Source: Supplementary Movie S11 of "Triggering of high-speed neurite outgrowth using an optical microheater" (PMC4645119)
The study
The authors focus a 1,455-nm infrared laser, which water absorbs strongly, near cultured rat hippocampal neurons to create a local temperature gradient, and test how neurites, calcium and the cytoskeleton respond.

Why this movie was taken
It is a drug-treated case, to be compared with untreated neurons. The medium contains 10 µM cytochalasin D, an inhibitor of actin polymerization. Neurons for microtubule imaging were cultured for 4 days. Green is tubulin-GFP (microtubules); magenta is CellMask, a cell membrane stain. Single merged confocal view. Starting temperature 36 °C, laser power 22 mW; a yellow circle indicates the heat source. The printed clock (min:s) runs from -00:30 to 01:31, with 203 frames, so about 0.6 s apart. Heating in these experiments lasts 60 s, presumably from 00:00 to 01:00 on this clock. Scale bar 10 µm.

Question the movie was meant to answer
With actin polymerization inhibited, do the microtubules or the cell outline change before, during or after local heating, and if so where and when?

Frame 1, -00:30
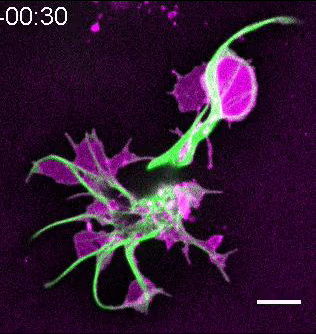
These are hippocampal neurites at four days in culture, built from two cooperating polymers. Microtubules, reported by tubulin-GFP, bundle into the stiff core of each neurite. Actin normally fills the flat lamellae and growth cones, where it pushes the membrane outward and, through retrograde flow, holds back microtubules trying to enter. Cytochalasin D caps actin filament ends and blocks their growth, so the experiment asks whether local heating can still move microtubules or the cell outline without new actin assembly. Heat could act on microtubules directly, by speeding tubulin assembly or motors.

Before heating, the neurons keep an extended, branched form. In the lower cell, tubulin-rich bundles leave a mottled central region, probably the base of the cell body, and run into curved neurites, one bent into a hook. Between and beyond them lie thin, angular sheets that carry CellMask but little tubulin, with spiky projections that may be residual filopodia or retraction fibres. The upper process ends bluntly beside the lower cell, packed with tubulin. Farther along, microtubules rim a rounded, membrane-rich expansion and a few thin ones cross it; it could be a flattened soma or a lamella. The looping may reflect weakened actin restraint, but one frame cannot show that, nor whether anything is moving.

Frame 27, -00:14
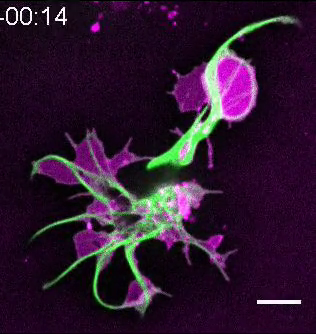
Before any heat, the neurons hold their shape, so this stretch sets the baseline. With cytochalasin D blocking actin growth, the CellMask-rich sheets show no clear ruffling or advance, and their angular edges and most of their spikes stay put over 16 s. Untreated growth cones usually remodel their edges on this timescale, so the stillness fits stalled actin assembly, although this movie has no untreated comparison. It also favours reading many of the spikes as residual or retraction fibres rather than active filopodia.

The microtubule bundles keep their curves, including the loop and hook, so the bending predates this interval and is not visibly progressing. Activity is limited to the mottled central region, where the fine tubulin and membrane pattern shifts, probably as organelles move among the microtubules or the cell changes slightly in height. A few neurite tips also shift by a micrometre or less, too little to call growth or retraction. Any heat response must exceed this background.

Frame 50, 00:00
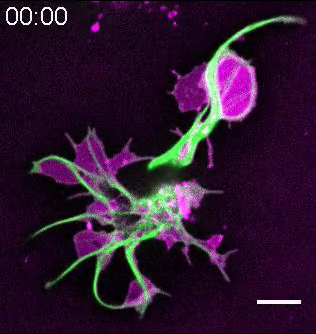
Just before heating, the neurons still keep their overall architecture, but some neurite tips are moving without any heat. The far tip of the upper neurite, tapered and carrying tubulin, creeps outward by about 1 µm over 14 s, mostly in the later part. A short spike at the end of one of the lower cell's neurites withdraws about 1.5 µm while swinging sideways, and is nearly gone by 00:00; the hooked neurite's end shifts subtly. Microtubules probably drive the advance by polymerizing or sliding outward. In other work, cytochalasin-treated hippocampal neurons can still extend neurites, as weakened actin no longer holds microtubules back. Bending or a focus change at these thin ends could also contribute.

The CellMask-rich sheets and most spikes hold their outlines, consistent with stalled actin assembly, and the shaft curves persist. No new thin process has appeared anywhere. The central region keeps its mottled texture with only small internal shifts. No heat source is marked yet, so baseline includes slow advance and withdrawal at individual tips; a heat response must be faster, biased toward the source, or include new processes.

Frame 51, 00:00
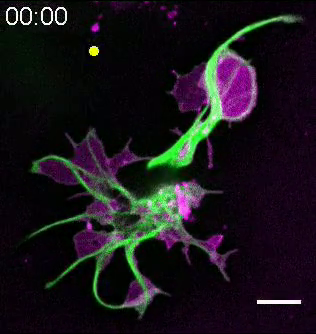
Heating has just begun in open medium, roughly 18 µm from the nearest membrane sheets of both neurons, and the cytoskeleton has not yet visibly responded. Water warms around such a focus within milliseconds, but less than a second has passed on the clock, too little for much tubulin assembly or motor-driven transport. The microtubule bundles keep their curves, hook and loop, and the actin-poor sheets and their spikes keep their outlines.

CellMask dims by about a third over the cells and by more in the cell-free medium, most strongly on the side toward the source, while tubulin-GFP dims only by about a tenth. A graded loss of this kind fits dye quenched by warmth better than a uniform focus shift, and it is not membrane loss.

The upper neurite's far tip now ends nearly 1 µm farther back, while the curved neurite of the lower cell appears longer as its faint free end comes into view. Such quick, opposite shifts fit refocusing or bending better than growth, and they weaken the earlier reading of the upper tip's creep as microtubule-driven advance. Neither is directed clearly toward the heat.

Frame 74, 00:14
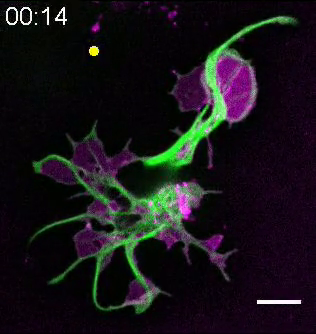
The heated neurons respond in two steps: free neurite ends are displaced within seconds, and then a microtubule-bearing process starts to grow toward the source. In the lower cell, the sheet corner nearest the heat draws its two small spikes into one tubulin-rich point. It stays put for about 7 s, then sends out a spike that gains about 2 µm in the next 7 s, roughly 16 µm/min. The blunt end of the upper process advances about 1.5 µm, partly toward the source, mostly in the first few seconds.

Other free ends behave as if pushed. The upper neurite's far tip and a lower neurite draw back about 2 µm over some six seconds and then regain part of it, leaving net losses of 1 µm or less. The curved neurite of the lower cell swings by about 5 µm within 2 s as its end comes into view. Thermal flow, relaxed tension or refocusing probably moves these ends.

Other sheet outlines stay fixed, arguing against whole-cell drift, but a slit beside a bundle in the heat-facing lamella opens to about three times its area. Bundles also bend beside the rounded expansion. The spike's delay argues against a direct thermal push; plus-end assembly or motor-driven sliding could extend it, and neither evidently needs new actin growth.

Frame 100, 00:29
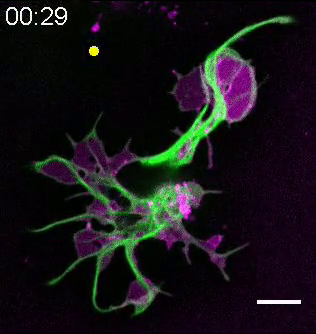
The neurons are now sending thin processes outward in several directions, so the response looks less source-directed than my last note suggested. The lower cell's heat-facing spike gains about 2 µm, at roughly 8 µm/min. From about 00:18, a spike on the lower cell's far side lengthens by nearly 3 µm, and a faint new one emerges from the far edge of the rounded expansion and reaches about 3 µm, both at 13-15 µm/min. Such rates suit microtubule plus-end growth, which warming speeds in other work; sliding by motors could also contribute, and neither needs new actin.

Beside the small lamella of the upper neurite, a strand peels away from the main microtubule bundle, leaving a gap between them, and fine tubulin lines become clearer in a sheet of the lower cell. Microtubules may be entering lamellae whose actin barrier is weak. The lower cell's curved neurite straightens within about 2 s near 00:15, its tip swinging 2-3 µm, which suggests bending or flow around a free end rather than growth. The upper neurite's far tip shortens slightly again.

Most sheet edges stay fixed, but gaps keep widening within the heat-facing lamella and a new one opens inside the rounded expansion, perhaps as bundles pull on thin, actin-poor membrane.

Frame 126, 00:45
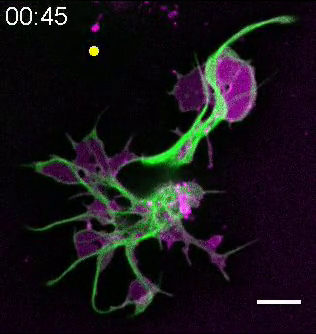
The heated neurons keep pushing out thin, tubulin-bearing processes, now from both cells and facing toward, away from and across the heat gradient. From about 00:31, the microtubule strand along the small lamella of the upper neurite grows past the membrane corner as a straight spike, gaining nearly 3 µm fairly steadily. From about 00:35, a new spike grows from beneath the lower cell's central region to about 2 µm. The heat-facing spike adds about 1.5 µm and then stops near 00:41, its outer part fading; the leftward tip, the far-side spike and the faint process from the rounded expansion each gain about 2-3 µm.

These advances of roughly 7-12 µm/min exceed most pre-heat tip movements. Microtubules are probably lengthening by warmed assembly or sliding outward, and drawing membrane into narrow sleeves where the actin cortex resists weakly. The merged view cannot separate the two.

Most sheet edges stay fixed, so lamellae are not spreading. The large bundles and blunt end of the upper process hold nearly still, and its far tip no longer shortens, so the early retraction was not a sustained response to heat.

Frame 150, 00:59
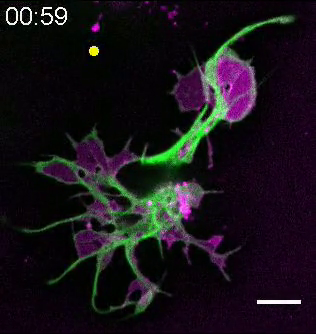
While heat continues, new thin processes keep growing while the first one collapses, so the response is not one-way extension. The lower cell's heat-facing spike holds its length until about 00:48, then loses about 4 µm in little more than a second, leaving a short stub. That is roughly 200 µm/min, much faster than microtubules usually shorten, so snap-back or buckling of a detached membrane sleeve is likelier than disassembly alone. Meanwhile a new tubulin-bearing spike rises sideways from the blunt end of the upper process, growing fairly steadily to about 3.5 µm, and the spike beneath the central region gains about 2 µm more. A fine strand from the corner of one of the lower cell's sheets reaches the neighbouring neurite and bridges the space between them.

The far-side spike first lengthens a little, then its outer part bends and fades, while the process from the rounded expansion dims too; the ends have probably left the focal plane rather than retracted. The curved free neurite curls back and forth, so its apparent length does not report growth. Opposite behaviours of neighbouring processes argue further against simple guidance by the gradient.

Most lamellar edges still hold, but a gap opens in the small sheet near the hooked neurite, probably where weakened actin lets thin cytoplasm be pulled apart.

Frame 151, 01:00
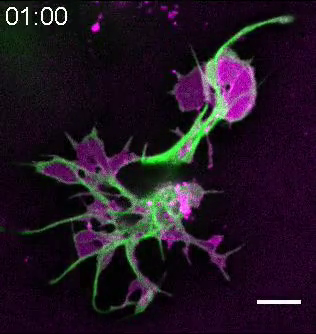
Heating has just stopped, and the neurons keep the shape they acquired during it. The sideways spike on the blunt end of the upper process, the spike beside its small lamella and the process beneath the central region all persist as the water starts to cool. They are therefore probably real tubulin-bearing extensions rather than distortions present only while the laser is on. Less than a second is too short to tell whether microtubules will now stall, shrink or keep growing.

CellMask begins to brighten in the sheets, the rounded expansion and the cell-free background, regaining over a third of what it lost at heat onset. This partial reversal supports warmed dye, not membrane loss and recovery. The curled end of the lower cell's free neurite swings by over 2 µm toward a straighter path, far too quickly for assembly. The same neurite swung when the laser came on, so heat-driven flow or relaxation probably moves it, and its bending is not a cytoskeletal response. The sheet edges and the lamellar gaps stay as they were, with no immediate resealing.

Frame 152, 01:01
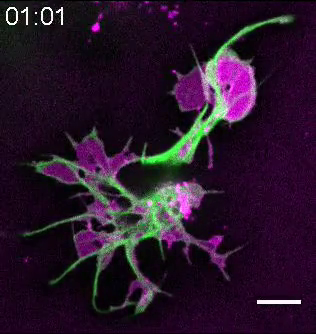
The neurons do not visibly reorganize in the first second or so after heating. The tubulin-bearing spikes on the blunt end of the upper process, beside its small lamella and beneath the central region keep essentially the same length and direction. The large bundles keep their curves, and the CellMask-rich sheets keep their outlines. CellMask is still brightening and has regained only about 60% of its loss, so cooling or dye recovery is probably incomplete. At the growth rates seen during heating, a tip would move only about 0.1 µm between these frames, so a slowdown, stall or reversal of microtubule assembly could not yet be seen.

The one clear movement is passive: the curved free neurite of the lower cell, curled at its end while the laser was on, now lies straight, so its outermost faint part looks shorter. Release from heat-driven flow, or the focus settling, explains this better than microtubule loss. The larger lamellar gap stays open, with no sign of rapid resealing.

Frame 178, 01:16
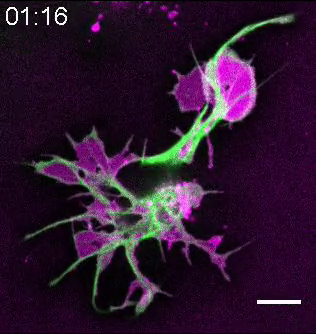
The cooled neurons keep their new processes, but growth slows and becomes selective. The spike beneath the central region and the spike along the small lamella, both advancing when the laser went off, hardly change over the next 15 s. The sideways spike on the upper process's blunt end still lengthens by just under 1 µm while looking thinner, and the faint process from the far edge of the rounded expansion gains about 1-1.5 µm; a thin tubulin line inside the expansion appears to run up to its base. These advances of about 3-6 µm/min are slower than the 8-15 µm/min reached during heating. The slowing fits warmth speeding microtubule assembly or sliding, while the continued growth of some tips shows that elongation at 36 °C does not need the laser.

The outer part of the lower cell's far-side spike becomes visible again within about 5 s, too fast for assembly, so refocusing probably restores it; afterwards it gains little. The main bundles and sheet edges hold, so heating has caused no wholesale microtubule collapse. Some small lamellar gaps look narrower, possibly early relaxation, but a focus change could contribute.

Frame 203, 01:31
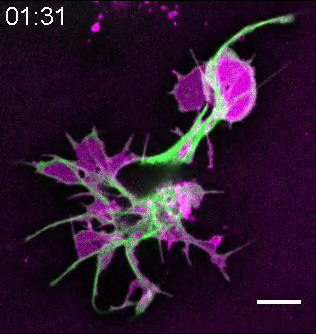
The neurons have settled into slower, mixed remodelling half a minute after heating, with no return to their pre-heat shape. The sideways spike on the upper process's blunt end tilts and lengthens by just over 1 µm, and the faint process from the rounded expansion gains about 1 µm, while the spike along the small lamella shortens by about as much over some 3 s near 01:21. That loss, at roughly 20 µm/min, suits microtubule shortening. The lower cell's far-side spike and the spike beneath the central region nearly stall. At roughly 4-5 µm/min, the extensions are slower than many during heating, perhaps as a heat-triggered burst of microtubule assembly or sliding fades, although dynamic instability alone could produce such variation.

Sheet edges and main bundles hold. The largest gap in the heat-facing lamella and the gap near the hooked neurite stay open, but a smaller gap in that lamella and the one in the rounded expansion narrow markedly. Thin gaps may therefore close without much new actin, unless focus has changed. Thus microtubule-bearing processes changed during and after heating without lamellar spreading, but their mixed directions leave the mechanism uncertain.

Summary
In these neurons, microtubule bundles form the neurite cores, while actin normally shapes the thin sheets and restrains microtubule entry. With actin assembly inhibited, the sheets neither ruffled nor spread visibly from -00:30 to 00:00; some neurite tips moved by 1-2 µm, but no new process formed. Within seconds of heating, free neurite ends shifted, some rebounding, and the upper process's blunt end moved about 1.5 µm, partly toward the heat. Tubulin-bearing processes then grew one after another: the lower cell's heat-facing spike from about 00:07, its far-side spike and a process from the rounded expansion from about 00:18, spikes along the small lamella and beneath the central region from about 00:31-00:35, and one on the blunt end from about 00:46, at roughly 7-16 µm/min. The heat-facing spike collapsed within about a second near 00:48, and gaps opened in several sheets. After heating, two spikes stalled and others grew at 3-6 µm/min. Microtubule assembly or motor-driven sliding probably pushes out narrow membrane sleeves that weakened actin cannot resist, but the two cannot be separated here.

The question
Largely answered. Before heating, the outline was almost still, with about one-sixth of the edge movement of the paper's untreated neurons. During heating (00:00 to 01:00), microtubules and the outline changed at the blunt end of the upper process, along its small lamella, beyond the rounded expansion and at several spikes of the lower cell, and edge movement rose about threefold; compare 00:00 with 00:45 and 01:00. Afterwards it fell back to the pre-heat level, while the new processes mostly persisted, as 01:31 shows. New actin assembly therefore seems unnecessary for these changes. Their timing ties them to heating, but growth in several directions gives little support for guidance toward the source. In the paper's colchicine-and-taxol movie, tubulin did not advance above baseline during heating, which suggests that free microtubule dynamics are needed and argues against a passive thermal push. One field and no unheated, drug-treated control leave causation unproven. CellMask dimming was strongest near the source and reversed on cooling, so it reports warmth, not membrane loss.

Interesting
The process beyond the rounded expansion aligns with a tubulin line inside it and kept growing, more slowly, after heating. Microtubules may cross an actin-poor edge and push membrane outward. I am moderately sure of the alignment, less so of the mechanism. Labelled EB3 comets and photoactivated tubulin, with low-dose nocodazole or dynein and kinesin-1 inhibitors, could separate assembly from sliding.

Gaps opened in several sheets during heating. The largest in the heat-facing lamella and the one near the hooked neurite remained at 01:31, while two smaller ones narrowed. Thin cytoplasm may tear or part under bundle tension, and small gaps may close without new actin. I am fairly sure of the gaps, unsure of the cause. Membrane-impermeant dye, drug washout and microtubule cutting would test this.

The heat-facing spike vanished at about 200 µm/min, far faster than microtubules usually shorten. A thin sleeve may have buckled or snapped back. This is speculative; brighter tubulin labelling with faster imaging in depth would show whether its microtubules disassembled or folded.

